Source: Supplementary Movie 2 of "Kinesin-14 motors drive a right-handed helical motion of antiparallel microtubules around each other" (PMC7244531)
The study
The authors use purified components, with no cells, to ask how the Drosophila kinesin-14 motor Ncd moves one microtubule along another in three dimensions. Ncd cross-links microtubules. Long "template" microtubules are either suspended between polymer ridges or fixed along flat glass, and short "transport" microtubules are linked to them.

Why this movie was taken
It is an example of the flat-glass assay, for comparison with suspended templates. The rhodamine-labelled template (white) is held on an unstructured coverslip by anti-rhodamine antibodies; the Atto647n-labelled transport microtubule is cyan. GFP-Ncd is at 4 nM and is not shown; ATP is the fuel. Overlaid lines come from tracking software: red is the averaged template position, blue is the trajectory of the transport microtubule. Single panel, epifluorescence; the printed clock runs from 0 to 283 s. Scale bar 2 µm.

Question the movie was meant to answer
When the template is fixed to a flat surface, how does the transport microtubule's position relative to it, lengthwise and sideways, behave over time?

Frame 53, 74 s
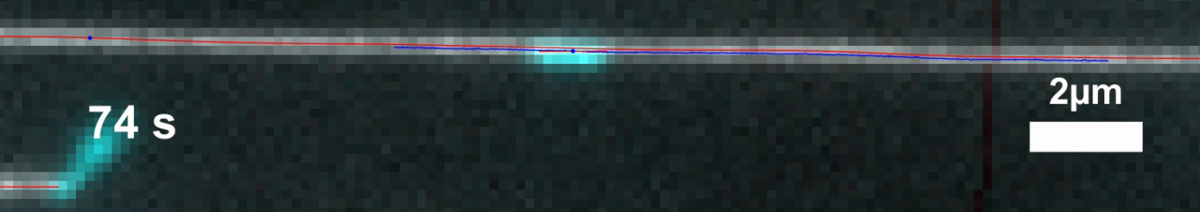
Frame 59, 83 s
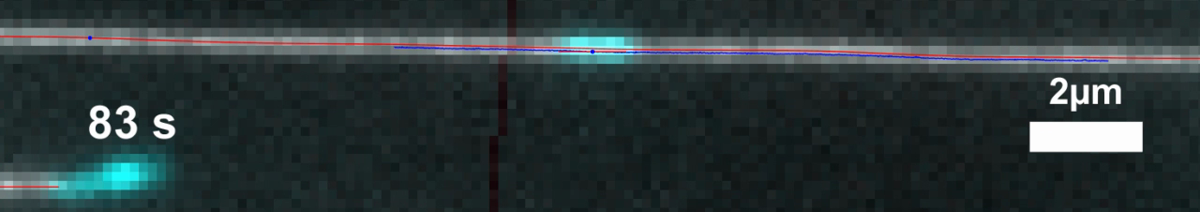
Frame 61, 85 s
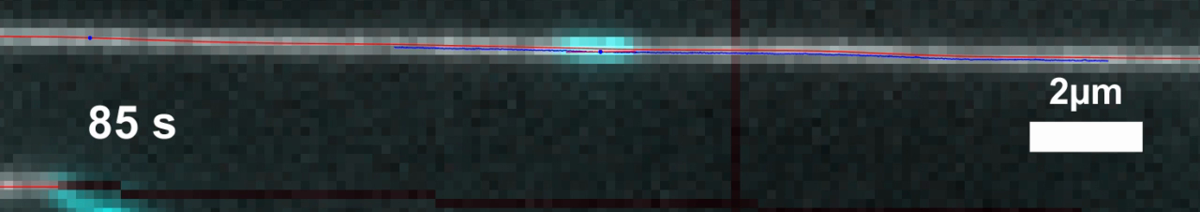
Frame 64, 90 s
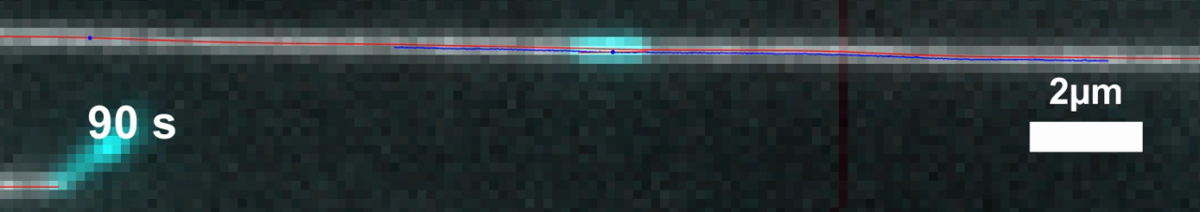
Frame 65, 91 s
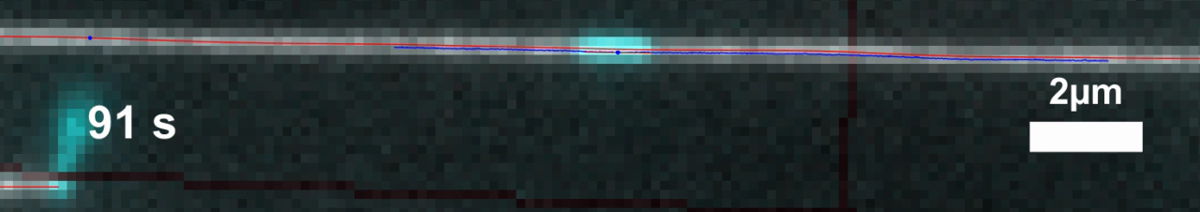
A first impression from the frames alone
Ncd-linked microtubule slides off its template but stays hinged end to end for over 30 s. Seen: after the overlap is used up at about 73-74 s, the second transport microtubule does not leave. Its trailing end stays at the template tip while the rest takes angles from the opposite side of the axis to about 130° back over the template. Established: single Ncd dimers are not processive, so a lone ordinary cross-link would be expected to let go soon. Inference: a few motors, or tail-bound motors that rebind repeatedly, persist at the terminus and form a flexible, load-bearing joint. If the pair was antiparallel, the joint links two minus ends, a minimal version of the pole focusing attributed to kinesin-14s. Motor number and polarity are not visible, and non-specific sticking at the tip is possible.

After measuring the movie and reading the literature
Sliding microtubule hinges at track end, then flips
In one event, a short microtubule pushed off the end of its track in an Ncd motor assay stayed attached by its trailing end, swung about for roughly 35 seconds, then folded back along the track and stopped sliding for the rest of the movie.

This is one event, and its cause is untested: the movie has no Ncd channel, no motor-free control and no polarity marks.

In this assay Ncd slides a short microtubule along a fixed one when the two are antiparallel; parallel pairs do not slide. At the lower left of the movie, outside the tracked example, a second transport microtubule runs off its template at a steady 52 nm/s. From about 73 to 107 s one end stays near the template tip while the rest swings between below the axis and about 130 degrees. Successive angles are nearly uncorrelated (lag-1 -0.11), so this looks like thermal swivelling on a soft hinge. The first reader's observation is right.

The reader stopped one frame early. At 108 s the microtubule folds back over the template, hinged end still at the tip, and stops moving lengthwise until 283 s (edge SD 0.012 µm). The upper microtubule keeps sliding, so ATP remains. By the paper's scheme the joint would be minus end to minus end, and turning about it makes the pair parallel. The arrest fits that, but does not prove it.

Not everything fits. After folding, the microtubule shifts sideways by up to about 0.2 µm, all visible parts together. That is more than a tightly locked pair should allow. Stage drift in the transport channel is not excluded: templates were imaged only before and after and my drift control was too noisy. Channel offsets of about 0.13-0.17 µm limit how well the joint can be placed. Sticking at the tip, or to glass, remains possible. Motor number and load-bearing are not shown.

None of the three other movies shows a comparable run-off in the frames sampled, so repetition is untested.

The authors knew of such events. Their peer review file says transport microtubules occasionally flip at the template's minus end and probably become parallel and locked. The article's text, Methods and Figs 2, 3, 5 and Supplementary Figs 2, 5 do not show it. Related papers describe kinesin-14 gathering at minus ends in parallel overlaps and Ncd-linked microtubules swivelling at crossings. Fink 2009 was not available to read.

Verdict: a real, clear example of something the authors state in one sentence. What is added is one lifetime, the hinge's angular behaviour and a lengthwise arrest with possible sideways movement. Pole focusing is speculation.

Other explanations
(1) Trailing end stuck to glass or antibody near the tip, about 7%. For: the joint is located only to 0.2-0.3 µm. Against: transport microtubules lack rhodamine and the surface is F-127 blocked; no slowing before run-off. Not excluded. (2) Non-specific microtubule-to-microtubule sticking at the tip, about 13%. For: gives hinge and lengthwise arrest, needs no motor. Against: the end slid freely until the last 0.2 µm. Not excluded without a motor control. (3) Arrest after fold-back from glass sticking rather than parallel orientation, about 10%, can coexist with a motor hinge. Against: sideways wander of the whole visible part, if it is real. ATP loss is excluded by the sliding neighbour. (4) Splice or second microtubule landing, under 2%: no duplicate frames, same object followed in every frame. (5) Flow-driven swinging: unlikely, since angles decorrelate between frames without a fixed direction.

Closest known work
Nearest: PMC7244531 (source, opened with its peer review file): same motor, assay and event, stated in one sentence with the parallel-locked outcome as likely. Left as new: one measured tether time, angle statistics and the behaviour after fold-back. PMC5216134 (KlpA, passages opened): parallel cargo stationary, motor accumulates at the minus end inside parallel overlaps, and it cites the same for Ncd; no run-off hinge found in those passages. PMC5992172 (Ncd tail anchorage, passages opened): microtubules 'swiveled a lot' about a pivoting point, usually a crossing, in the hindered-diffusion assay; not a template end. PMC10987665 (KIF11, passages opened): cargo flips orientation and starts to move; different motor. PMC6198040 (HSET networks, passages opened): network order, no single-pair hinge found. PMC6533735 and PMC6037785: abstracts only; yeast pivoting into antiparallel bundles, and HSET alone not making asters from preformed microtubules. Fink et al. 2009 was not found in the searchable collection and not read; it may contain this event.

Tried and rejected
No run-off found in the sampled frames of Movies 1, 3, 4. Movie 4 end spots not used as evidence: polarity and arrival unseen. First edge estimate after the fold (SD 3.3 px, drift -0.038 px/frame) was threshold-unstable and replaced by a fixed-level fit. My first report said the folded microtubule 'does not move': corrected, because the sideways position changes. Upper-microtubule drift control failed. Frame 69 angle discarded as cropped. Load-bearing joint and slowing before run-off rejected as not shown.

